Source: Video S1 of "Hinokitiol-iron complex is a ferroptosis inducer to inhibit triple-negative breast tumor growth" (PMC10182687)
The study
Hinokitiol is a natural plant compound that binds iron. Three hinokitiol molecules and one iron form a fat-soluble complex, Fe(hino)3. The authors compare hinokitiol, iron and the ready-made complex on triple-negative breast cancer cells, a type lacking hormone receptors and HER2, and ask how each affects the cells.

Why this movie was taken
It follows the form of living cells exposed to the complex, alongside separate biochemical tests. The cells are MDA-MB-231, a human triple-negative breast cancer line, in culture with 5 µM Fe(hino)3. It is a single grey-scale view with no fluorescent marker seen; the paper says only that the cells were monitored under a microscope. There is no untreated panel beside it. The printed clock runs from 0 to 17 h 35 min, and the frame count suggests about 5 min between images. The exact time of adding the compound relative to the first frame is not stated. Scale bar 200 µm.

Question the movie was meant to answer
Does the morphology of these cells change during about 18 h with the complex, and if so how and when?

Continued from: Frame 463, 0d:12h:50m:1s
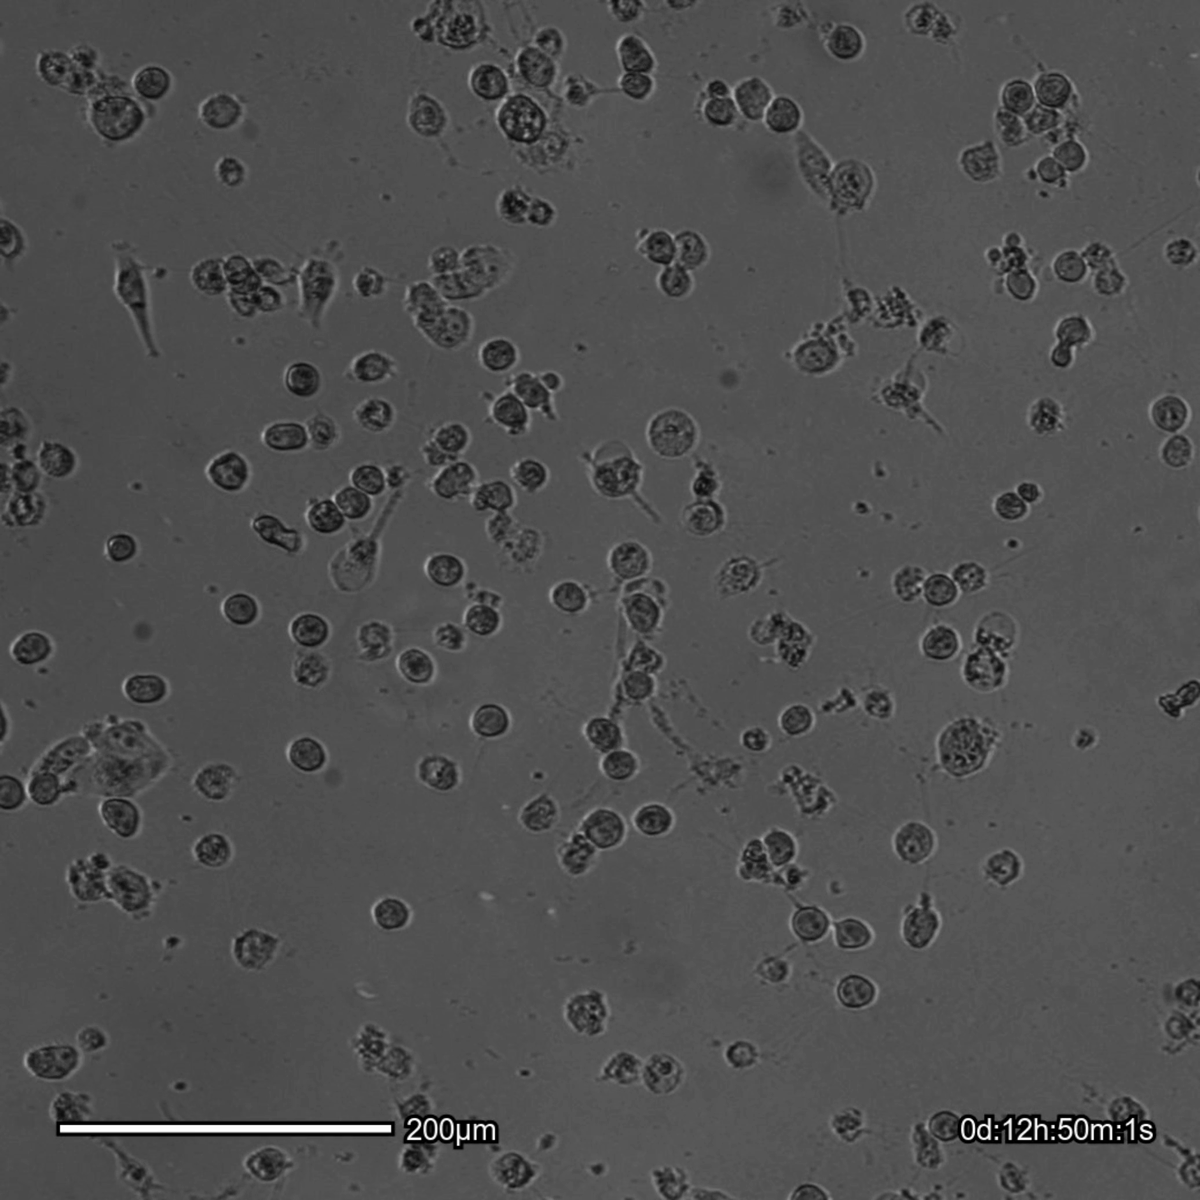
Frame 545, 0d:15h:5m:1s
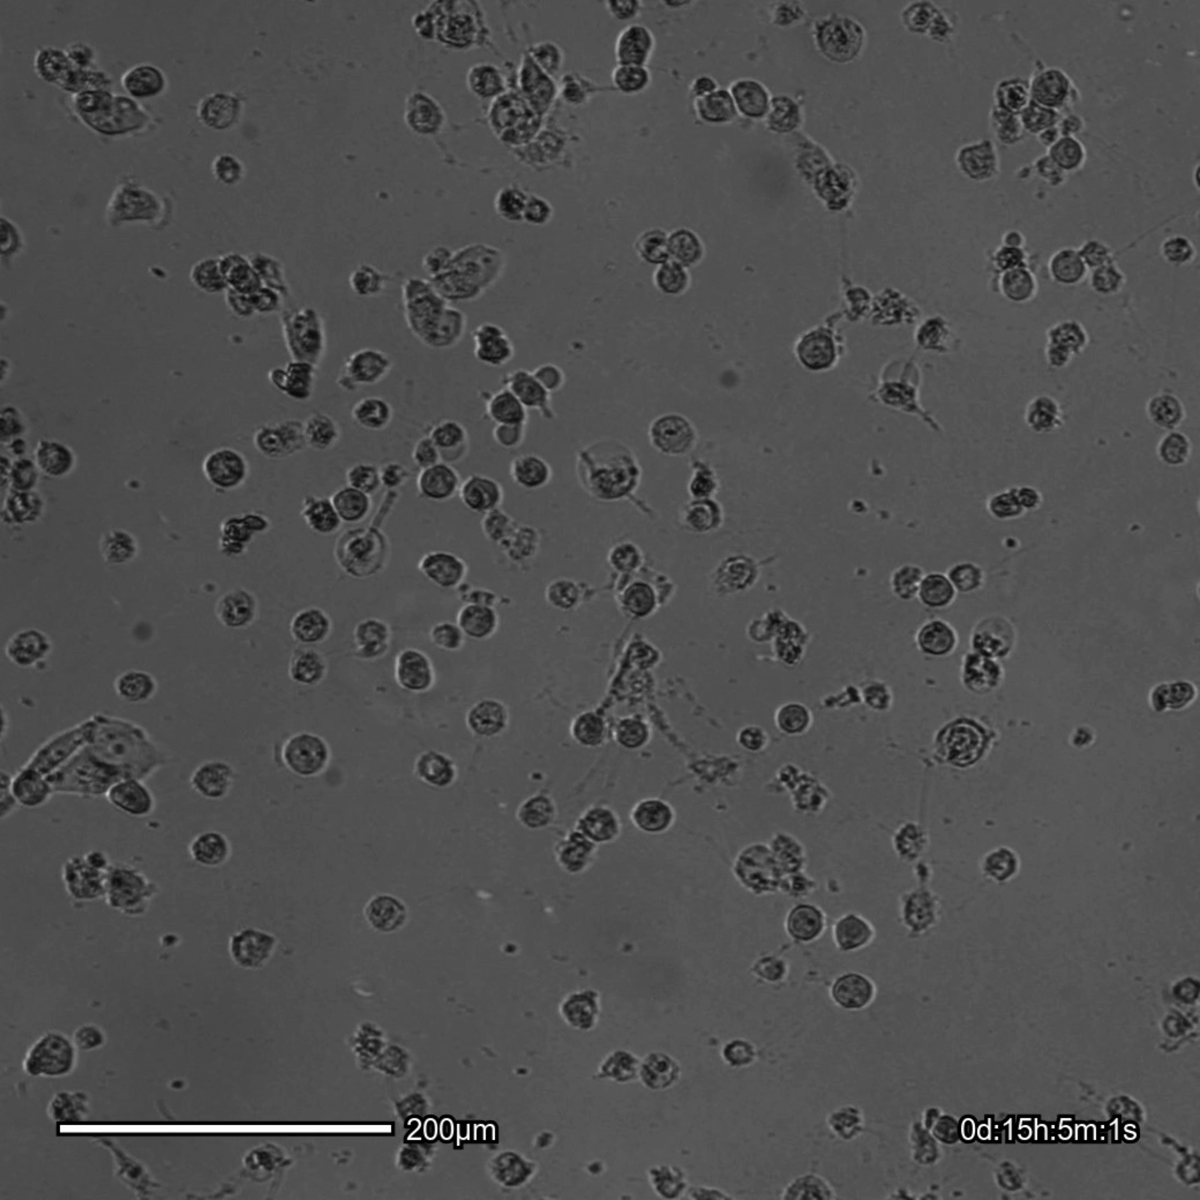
Two fates are diverging: more rounded cells lose membrane or cortical control, while a small surviving group keeps remaking its adhesions. Several sharp-edged balls in the left half become pale and granular, one by 14h, others by 15h05, consistent with leakage after rounding. In the tailed central-left cell, the bulb becomes a clear sphere around a dense remnant by about 14h20, and the two-armed cell's dome broadens around its body, supporting water entry beneath detached membrane. Near them, a dumbbell-shaped cell becomes dark and lobulated between 13h30 and 14h, and a smooth ball above does so by 14h20; either apoptosis or strong blebbing could do this.

Among the survivors, both upper-left spindles retract between about 13h40 and 14h. One loses its tail, keeps crawling, and is a short, fan-shaped cell by 14h50. The other gathers into a ball and then lengthens again by 15h05. Losing adhesion is therefore still reversible in these cells. The broad lower-left cell holds its spread as an angular sheet with its nucleus visible, and an upper-left ball flattens. Survivors may differ in iron storage or antioxidant defence.

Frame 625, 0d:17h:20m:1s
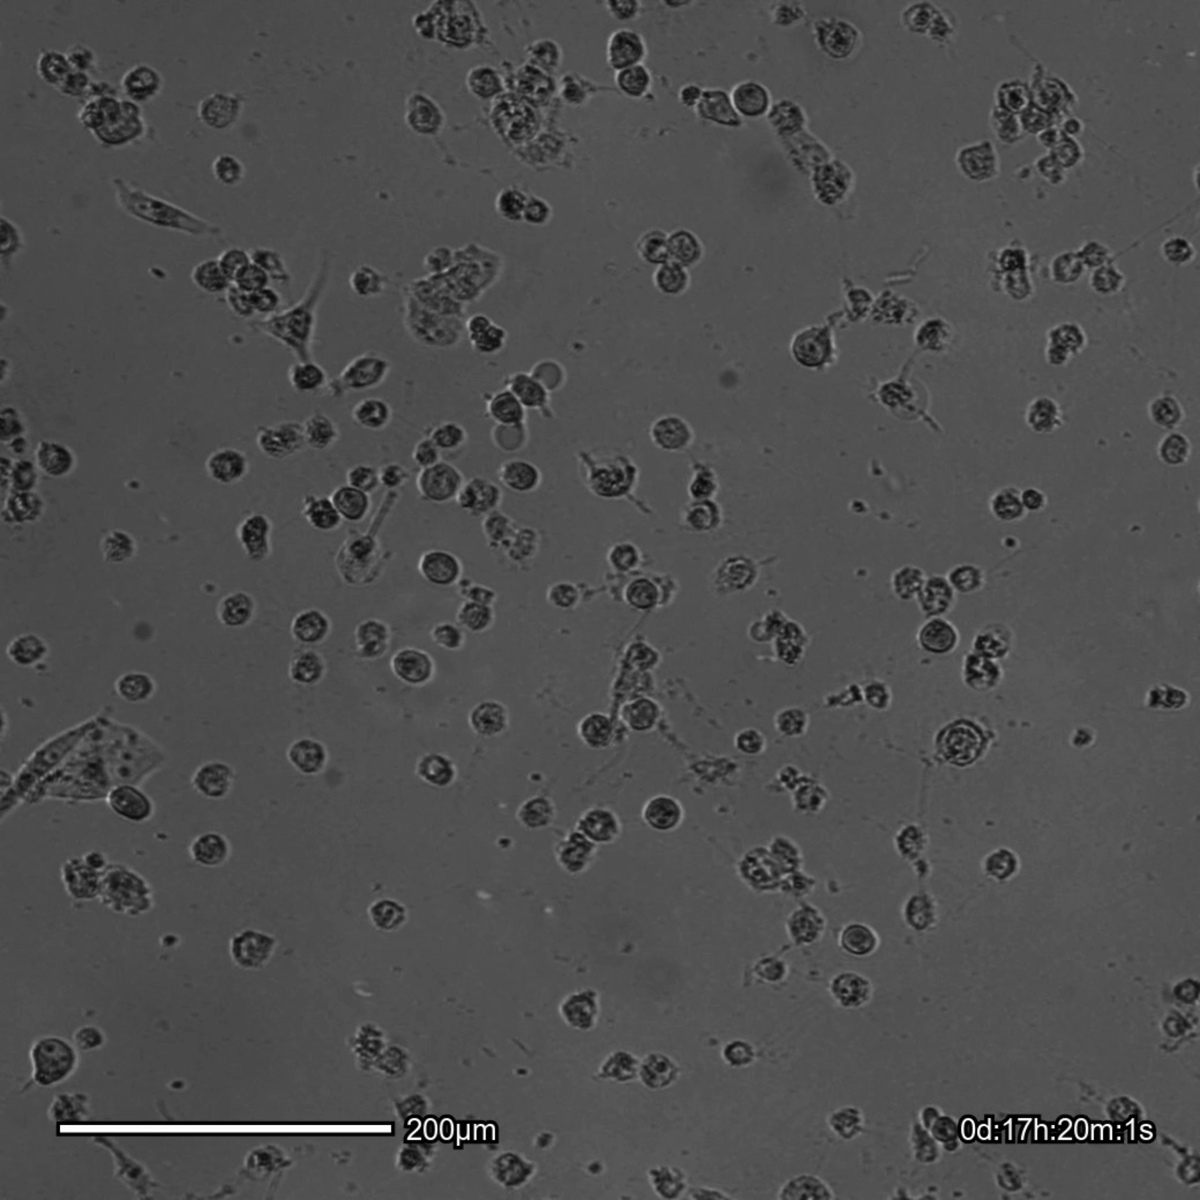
The culture has split: most cells are rounded and many of them are failing in place, while a few survivors rebuild strong adhesions. The upper-left fan-shaped cell lengthens from about 15h25 into a slender spindle, and the neighbour that had balled up at 14h draws out into a branched, triangular cell by 17h20. The broad lower-left sheet keeps its spread area, so the actin and integrin machinery still works in these cells, perhaps because they take up or release less iron.

Ballooned cells now lose their tension. The outline of the two-armed cell's dome fades between about 15h05 and 15h20 to a faint trace, and the tailed cell's sphere slackens into an irregular sac, consistent with rupture of a water-filled membrane. Two adjoining flat cells left of the upper centre look paler and more granular by about 16h30, but they stay spread with nuclei visible, so thinning is as likely as leakage. An upper-left flattened cell becomes knobbly.

The dark, lobulated cell left of centre draws together into one bean-shaped body by about 16h, so its lobulation was not clear fragmentation.

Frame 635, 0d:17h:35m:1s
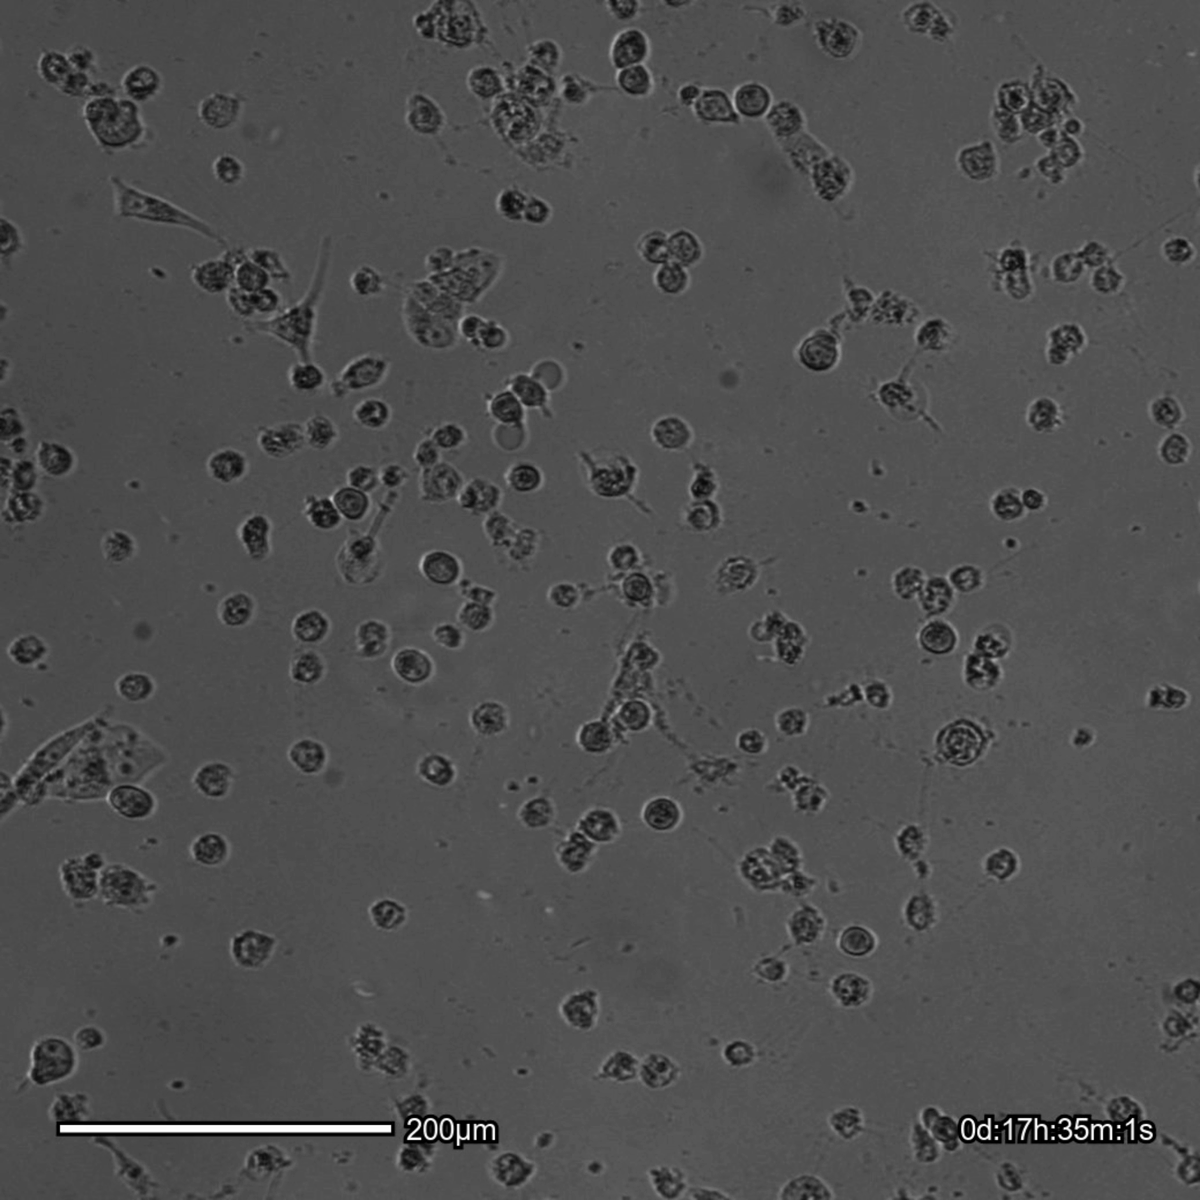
Both fates continue to the end of the record: a few survivors strengthen their anchorage while rounded cells go on failing. The upper-left spindle broadens at one end and stretches the other to the neighbouring cluster, and the triangular cell lengthens its upper arm, so actin and adhesion remodelling still works in them. Left of centre, a sharp-edged ball turns pale and granular over the last ten to fifteen minutes, consistent with membrane leakage after rounding. A teardrop-shaped cell right of the upper centre gathers into a smoother ball, so anchor release has not ended.

The upper-left knobbly cell smooths again, suggesting reversible blebbing. The two adjoining flat cells regain clearer outlines, which favours living, thin cells over leaking ones.

Over 17.5 hours, form changes from mostly spread to mostly rounded, blebbed or pale. Adhesion loss precedes much of the apparent death, but without markers or untreated cells, neither the death route nor Fe(hino)3 as its cause is established here.

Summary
MDA-MB-231 cells stay spread when integrin anchors resist actin tension, and they keep their volume while membrane and cortex hold. At 0 h most are spindles or flat sheets, with a minority rounded. In the first 5 to 10 minutes many draw in their margins, but by 20 to 50 minutes many have pushed out broad lamellipodia again. Over the first two to three hours cells crawl and divide, and a few collapse. From about 3 to 4 h, cells shorten without dividing and mostly do not recover. By 6h35 anchor release dominates, often as recoil within a single five-minute step after hours of holding. By 8 to 9 h most cells are round, and the area they cover changes little afterwards. Movement between images falls by about half from the second hour to the end.

Damage overlaps with this and then builds: lobulated cells from 6h10, sudden loss of outline in flat cells and paling of rounded ones from about 8h10 to 9h10, a first clear crescent on a rounded cell at 9h40, and common domes and bulbs from about 11h20. Some domes later fade or slacken, consistent with membrane rupture. Blebbing sometimes reverses, and some pale, flat cells keep or regain clear outlines, so single appearances are poor proof of death. A few survivors cycle: one upper-left cell re-elongates at 9h, retracts at 10h and again near 14h, and is a spindle at the end; its neighbour rounds near 14h and then re-extends; a lower-left sheet stays spread. Iron-driven oxidative damage could link adhesion loss to membrane failure, but this is a guess.

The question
Yes, morphology changes strongly, and the movie answers clearly how and when within its record. Mostly spread cells (0 h), after a brief reversible contraction, become a mixture with many compact cells (4h20), then mostly rounded (8 to 9 h). Ballooned, knobbly and granular forms are prominent by 12h50 and persist to 17h35 beside a few spread survivors. The response is asynchronous, and much of the rounding precedes apparent death.

It answers only partly what this means. Without an untreated panel or a known time of addition, the change cannot be attributed to Fe(hino)3. Without markers, apoptosis, ferroptosis, pyroptosis and secondary necrosis cannot be separated, nor deaths counted reliably. In osteosarcoma lines the same complex is reported to cause ferroptosis at moderate doses and pyroptosis at higher ones (PMC12374815), and ion and water entry with swelling before rupture is described for ferroptosis (PMC11283900), so the clear domes alone do not choose between them.

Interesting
1. A sister pair born by 2h50 stays round, and both cells lose their bright, sharp rims together between about 8h30 and 9h10, whereas earlier daughters began flattening. Post-mitotic adhesion assembly may be especially sensitive, and sisters may share their fate. I am sure of this pair, not of a general rule. Test: score daughter respreading and time of failure by birth time, treated and untreated, with a paxillin reporter.

2. Many rounded cells keep sharp outlines for hours before paling or ballooning. Adhesion loss may be an early, separable injury, or detachment may itself promote death. I am fairly sure of the delay, unsure of the mechanism. Test: image a membrane-integrity dye, a caspase reporter and a lipid-peroxidation probe together, with ferrostatin-1, a caspase inhibitor or an iron chelator.

3. A few cells lose and remake their spread shape repeatedly while neighbours fail. They may store more iron in ferritin, have stronger antioxidant defence, or simply receive less complex. I am confident of the cycling in the two upper-left cells, but the cause is speculative. Test: track labile iron and ferritin per cell, then isolate and rechallenge survivors.

